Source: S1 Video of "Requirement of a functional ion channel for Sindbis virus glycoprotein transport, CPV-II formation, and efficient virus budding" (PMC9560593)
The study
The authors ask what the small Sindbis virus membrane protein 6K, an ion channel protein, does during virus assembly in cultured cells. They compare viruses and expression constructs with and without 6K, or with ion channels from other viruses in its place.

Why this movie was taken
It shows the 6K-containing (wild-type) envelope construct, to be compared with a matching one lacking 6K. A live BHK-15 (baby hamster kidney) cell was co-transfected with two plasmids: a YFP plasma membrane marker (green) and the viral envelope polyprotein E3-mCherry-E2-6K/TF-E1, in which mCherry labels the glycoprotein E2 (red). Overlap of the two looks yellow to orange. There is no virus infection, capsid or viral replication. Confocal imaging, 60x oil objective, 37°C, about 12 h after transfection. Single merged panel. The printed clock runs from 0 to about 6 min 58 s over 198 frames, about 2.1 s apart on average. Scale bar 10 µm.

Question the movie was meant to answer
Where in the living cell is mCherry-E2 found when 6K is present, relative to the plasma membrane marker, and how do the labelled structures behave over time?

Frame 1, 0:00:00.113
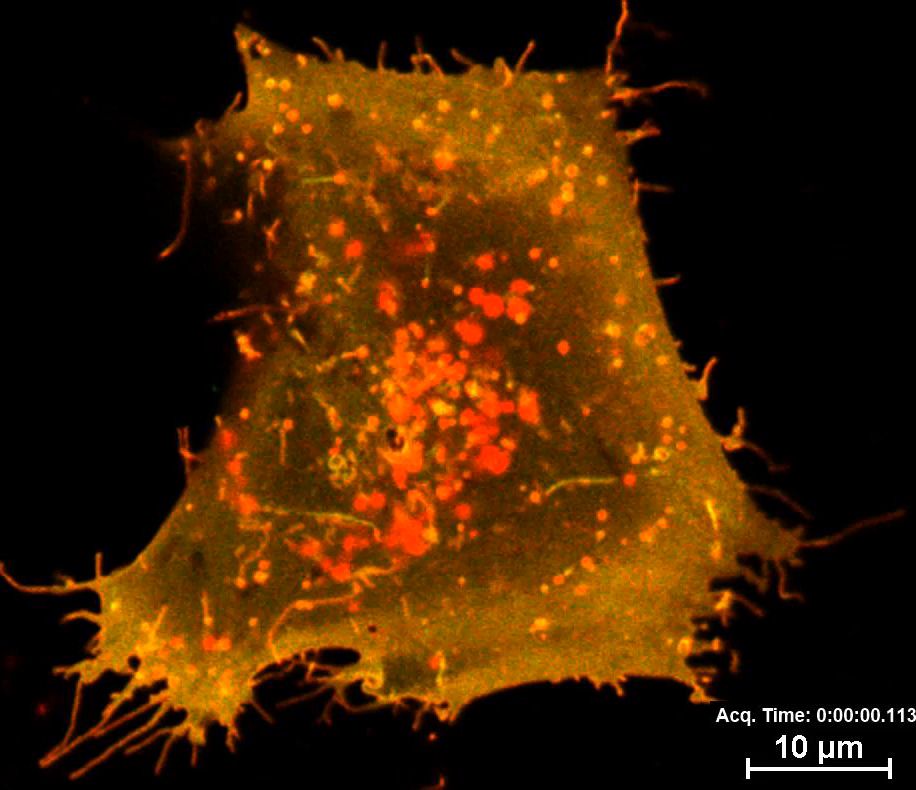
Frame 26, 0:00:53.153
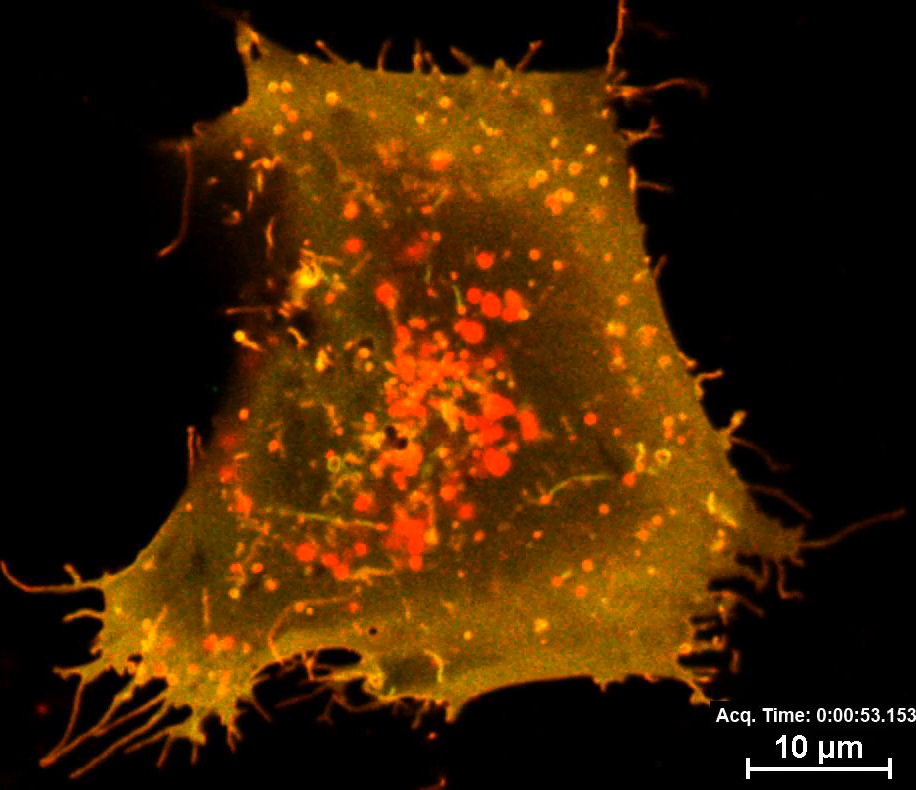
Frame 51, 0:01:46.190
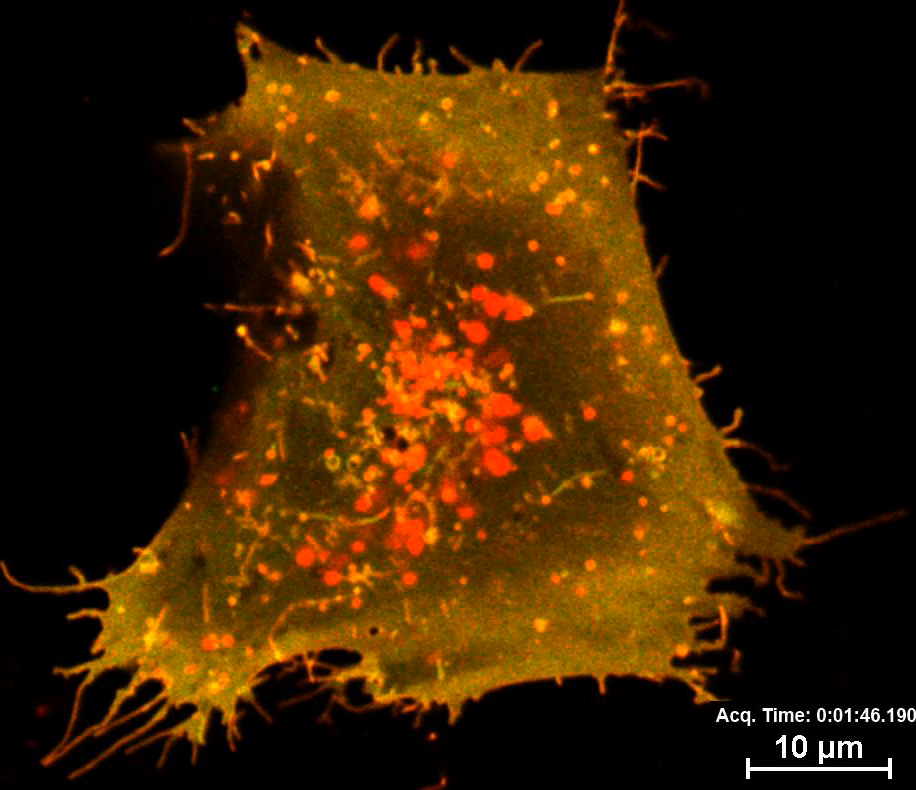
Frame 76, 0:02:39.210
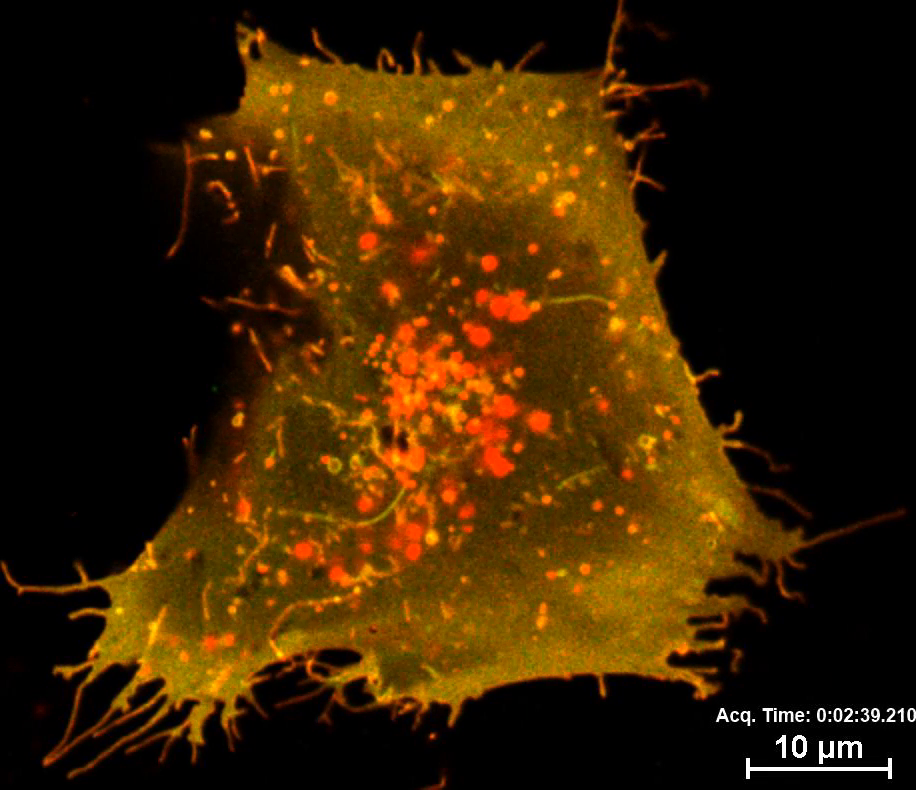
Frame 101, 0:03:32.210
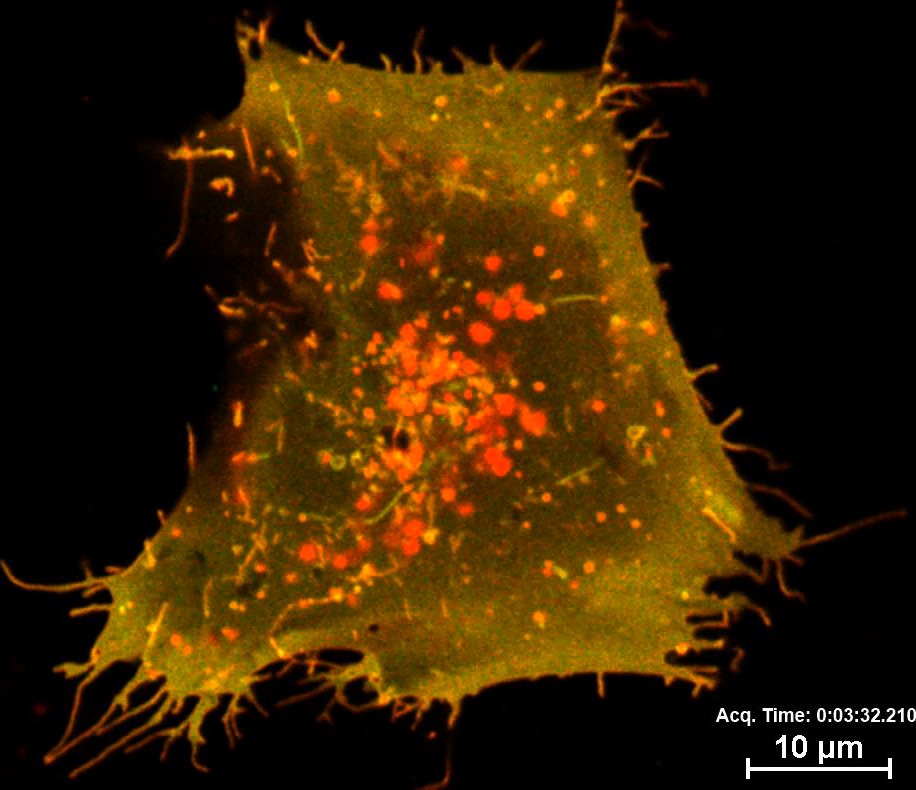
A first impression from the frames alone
Large bodies are filled with mCherry, while small mixed compartments show label on their rim. Seen: the largest bodies (about 1-2 µm) look uniformly filled with mCherry and carry almost no YFP throughout. Smaller rings carry both labels on a resolved outline. Established: mCherry sits on the luminal side of E2 in this construct, and mCherry resists acid and lysosomal proteases. Inference: a membrane-bound glycoprotein should outline a body this wide, so the big pool may be soluble mCherry cut from E2, or E2 on internal membranes of a multivesicular body. It would then be a degradative endpoint rather than E2 waiting for export. This matters for the with/without-6K comparison, because mCherry in such bodies need not mean intact E2. Display saturation could hide a rim.

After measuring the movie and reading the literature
Some red viral-protein bodies look filled, not rimmed
In one cell making Sindbis envelope proteins without 6K, a few red bodies were filled with the red tag rather than outlined by it; similar bodies with 6K were too overexposed to judge, so what the red tag marks inside them is unsettled.

What fails comes first. The largest red bodies in S1 are overexposed. Of 21 round bodies at frame 1, 20 are clipped, and from 52 track seeds only one red-only body ever dropped below saturation, with a blurred edge. The first reader's 'uniformly filled' is therefore untested in its own movie. No lysosome marker, antibody or free-tag blot was found for these cells, so the degradative reading is untested too.

What stands is narrower. A ring of about 0.7 um beside the cluster in S1 carries YFP and mCherry on its rim. It shows that the red channel can resolve such a rim when not clipped. The large red bodies carry little of the plasma membrane marker, once the green contributed by the red colour table is allowed for.

The matched movie without 6K shows similar round red bodies. I selected them while clipped, blind to their inner profile, and followed them as they bleached. Three of 13 became measurable and three of three were filled, with centre/max 0.99-1.00 and edges of about 0.3 um. All are 0.7-0.9 um, smaller than the class the reader meant. With good or medium optics a thin shell should show a dip at that size; with poor optics it would not. A looser detector found filled profiles up to about 1.3 um (18 repeated observations, centre/max 0.87-1.00), but it favours bright centres and counts bodies more than once.

So some bodies in one cell without 6K probably hold mCherry inside, in the lumen or on internal membranes. A late endosome, lysosome or multivesicular body fits best, at about even odds. Packed secretory membrane remains a serious rival: Fig 4E shows round vesicles with both E2 and 6K, which the authors place in the secretory pathway. Free mCherry is plausible because the tag can be cut from lysosomal fusions and stays bright (PMC3931630), but here it is only an inference.

The source describes E2 on large vesicles without 6K. Its Fig 3A shows red bodies with 6K as well, outside the enlarged region. Its S3 Fig C pictures filled and rimmed vesicles side by side in infected mosquito cells, and an earlier paper places glycoprotein inside such vesicles (PMC5312085). The finding is a new case of a known kind.

Its use is a caution: red bodies occur in one cell with and one without 6K, and their mCherry need not be intact E2 awaiting export. It does not touch the missing surface signal in S2. Unclipped raw data, an anti-mCherry blot and LAMP1 labelling would settle it.

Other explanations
1. Clipping or blur: explains the S1 'fill' as seen. For S2 the three bodies kept edges of about 0.3 um and stayed filled after bleaching out of clipping, but they are 0.7-0.9 um wide, where poor optics would fill a shell. About 0.2 that it explains everything.
2. Packed secretory membranes (Golgi/TGN or CPV-II-like) with intact E2: would look filled; supported by 6K/E2 vesicles in Fig 4E and the authors' Golgi/ER data; against it, many isolated round 1-1.5 um bodies, while CPV-IIs are given as 0.5-1 um here and 0.2 um in BHK. About 0.25.
3. Aggregate in ER or cytosol: untested, about 0.05.
4. Virions budded into vesicles, as in mosquito cells: no capsid here, so near zero.

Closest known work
Nearest: PMC5312085 (opened, passages): in infected mosquito cells glycoproteins are inside large vesicles in 3D reconstructions, with lysosomal degradation of virions proposed; in BHK cells E2 is placed on ER, Golgi, CPV-II and plasma membrane. PMC9560593 (source, opened): S3 Fig C pictures filled and rimmed vesicles. PMC3931630 (opened): mCherry cut from a soluble lysosomal fusion stays fluorescent in lysosomes. PMC4690852 (opened, passages): the tag and its acid tolerance. PMC10085801, PMC6086482: abstract only. Left as new: only that without virus or capsid, in a BHK cell lacking 6K, 3 testable red bodies were filled, and that red-only bodies are also seen in a cell with 6K.

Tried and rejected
Rim test on the large S1 bodies: failed, still clipped at the end. Direct reading of YFP from G: rejected, red colour table adds green. Trackers S2d, S2f, S1c, S1d moved onto neighbours and are not used. A check returned no output; replaced by a check. A check profiles partly undefined; redone in a check. A check's detector favours bright centres, so a check repeated the test with seeds chosen while clipped; this cut the usable sample to 3 in S2 and 1 in S1. Abundance with versus without 6K not compared: one cell each, different display scaling. Searches found no direct report of free mCherry or lysosomal E2 in alphavirus cells.

